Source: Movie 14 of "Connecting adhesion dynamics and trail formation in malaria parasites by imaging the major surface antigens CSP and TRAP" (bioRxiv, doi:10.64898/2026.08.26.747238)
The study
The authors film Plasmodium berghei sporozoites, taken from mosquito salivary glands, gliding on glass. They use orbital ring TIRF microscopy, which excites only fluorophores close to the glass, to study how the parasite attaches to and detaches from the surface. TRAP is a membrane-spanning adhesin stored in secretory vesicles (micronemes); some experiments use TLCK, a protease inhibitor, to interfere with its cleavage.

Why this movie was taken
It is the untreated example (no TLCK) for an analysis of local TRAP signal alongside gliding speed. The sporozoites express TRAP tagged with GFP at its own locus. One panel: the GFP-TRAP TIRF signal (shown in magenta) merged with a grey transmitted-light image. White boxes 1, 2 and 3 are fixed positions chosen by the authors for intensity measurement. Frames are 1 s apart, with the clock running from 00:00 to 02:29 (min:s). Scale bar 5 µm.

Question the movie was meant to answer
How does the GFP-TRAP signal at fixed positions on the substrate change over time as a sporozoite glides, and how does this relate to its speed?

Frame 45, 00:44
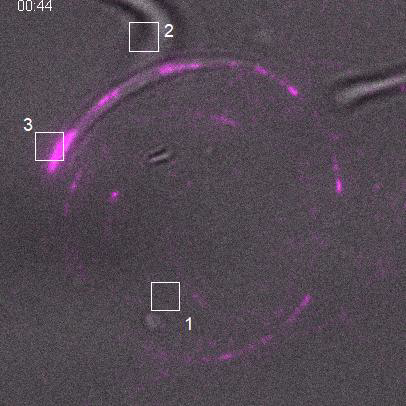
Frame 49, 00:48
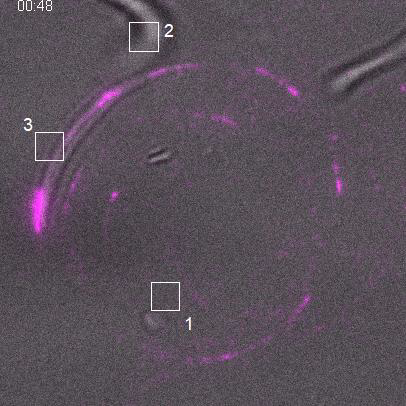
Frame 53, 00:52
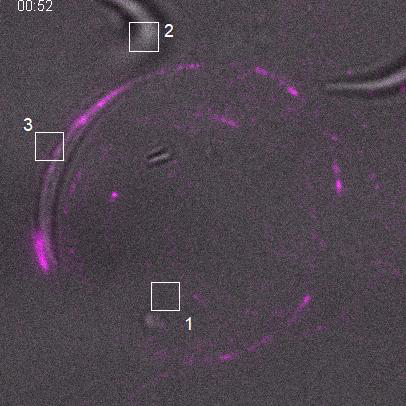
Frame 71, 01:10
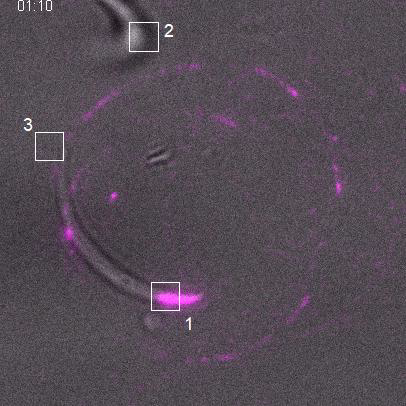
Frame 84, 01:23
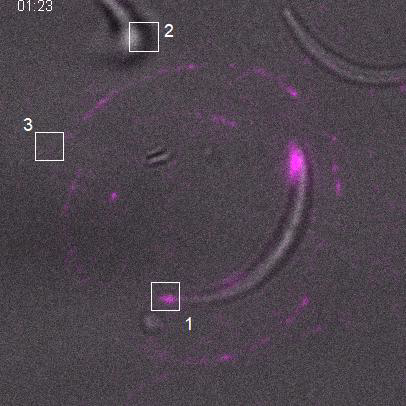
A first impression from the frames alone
Front lift-off follows failure to lay a new TRAP anchor, not low apical TRAP at the start. Seen: before each loss of the apical TIRF signal, the apex had stopped leaving stationary patches although it was still TRAP-bright at first. The last anchors were the patch shed before box 3 (00:44), the box 1 spot (01:11) and the 02:13 spot. The apical patch then travelled with the tip, dimmed, and the front went dark and bent or swung. In the first two cases the tip was roughly 11-12 µm past the last anchor, measured along the path against the scale bar, so only the posterior body was still held. Inference: converting carried TRAP into glass-bound TRAP, rather than the amount at the apex, may decide whether the front stays down. Maximum anchor spacing would then be limited to about the length the body can support. A counterexample tempers this: between the 01:25 anchor and box 2 the tip covered a similar distance without lifting, although weaker patches may have held it.

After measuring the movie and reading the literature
Front lift-off often, not always, follows missing anchors
In two filmed malaria parasites, three of five clear losses of front contact came 9 µm or more past the last adhesive patch and two came within about 4 µm, while four of seven long bare stretches were crossed without full lift-off, so missing anchors may favour lift-off but are neither needed nor enough, and cause is untested.

Two tests that the causal claim needs are missing: an independent measure of apex height, and a way to block anchoring alone. Everything below is association, in two parasites.

A sporozoite sticks TRAP to the glass near its front, glides over it and leaves it as trail. The first reader proposed that the front lifts when it stops laying anchors although TRAP is still plentiful at the apex. I unrolled the path into kymographs, where anchors are vertical lines and the apical patch a diagonal.

Two of three cited events hold. Before frames 56 and 75 the bright patch slid about 9-13 µm past the last anchor without leaving another; the front then darkened and swung. In the separate GFP panel of the same recording the apex was still bright, though about 30% down from its recent peak. The third event is the tip leaving the image.

The reader missed two lifts soon after anchoring: frame 17, about 2 µm past a strong anchor, and frame 129, about 4 µm past one. Adding Movie 7, three of five full onsets were 8 µm or more from the last anchor and two were not. Of seven bare stretches of 8 µm or more, three held a full lift and four did not. So missing anchors are neither necessary nor sufficient.

They may still raise the risk. Against all attached frames, onsets lay farther from an anchor (AUC 0.79-0.88, p 0.002 or less), which contradicts my first reading. Part of this is built in, because frames spent on a successful anchor count as zero and neighbouring frames are not independent. Off-anchor only, the excess is 3 of 16 against 2 of 42 frames, p=0.12: suggestive, not shown.

The causal reading stays untested. The authors attribute the front patch to micronemes inside the parasite, and Supplemental Fig. S6 labels it so. Its brightness therefore mixes amount with height. A slightly raised apex could both fail to anchor and later lift. My transmitted-light check could not settle this.

Fig. 4C already draws the front raised and then landing at a new adhesion, apparently in this recording, and Fig. 3A marks detached parts of a parasite. Neither they nor Fig. 6 relate lifting to anchor distance. The nearest opened paper, PMC12583564, shows that gliding depends on forming the next front adhesion; PMC8557484 describes one-end waving. What is left is a small count: lifts far from an anchor were three of five, and in Movie 14 two of two far lifts lasted longer than two of two near ones.

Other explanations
1. Failed conversion of TRAP into an anchor causes lift-off (first reader). For: the distance association above, 3 of 5 onsets at 9 µm or more. Against: 2 of 5 near an anchor, 4 of 7 long stretches without full lift, association not significant off-anchor. No test of cause exists here. About 25%.
2. Distance sets the duration and swing of a lift rather than its start. For: 2 of 2 near-anchor lifts were brief (about 2-5 frames, no swing); 2 of 2 far ones in Movie 14 lasted 7-10 frames and swung; the Movie 7 lift was prolonged. Against: grouping made after seeing the data. About 15%.
3. TRAP-independent front adhesion (for example TREP) fails. For: bare stretches crossed without lift. Against: not imaged. About 7%.
4. Artefact (focus, bleaching, saturation). Against: trail stays visible while the apex darkens, the signal recovers, and the GFP panel agrees. Event (c) alone is a field-edge artefact. About 3%.

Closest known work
PMC12583564 (passages opened), nearest: RICM shows adhesions form at the anterior, grow and disassemble at the posterior, while patch gliders cannot grow or add a second site. Same: gliding depends on a next front adhesion. Differs: no GFP-TRAP and no distance from the last anchor to apex lift. PMC8557484 (passages opened): waving is one-end attachment, a second adhesion is a prerequisite of gliding, TREP is suggested for front cohesion and TRAP for rear. Differs: knockouts, no TIRF. PMC3406075 seen only as a search abstract. Münter 2009 is cited in both opened papers but was not read. Left as new: only the distance and count description of lifts in two parasites.

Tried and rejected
My first version said missing anchors do not predict lift-off. The distance test I had not run came out against that, so I withdrew it. Tests needed: (1) distance at onset against attached frames, run, favours the reader; (2) the same without on-anchor frames, not significant; (3) bare stretches with and without lift, 3 of 7; (4) apex height independent of TRAP, not possible: ridge contrast jumps with body shape and a second parasite contaminates frames 90-95; (5) perturbed anchoring, not available in these movies. Caveats: onsets chosen by eye; 5 events, 2 parasites; frames not independent; I added starting anchors for both laps by hand; bare-stretch ends depend on threshold. The first Movie 6 apical reading had wrong panel scaling and is discarded. Automatic onsets at frames 20, 66, 89, 132 are continuation, landing, partial dip and threshold crossing.

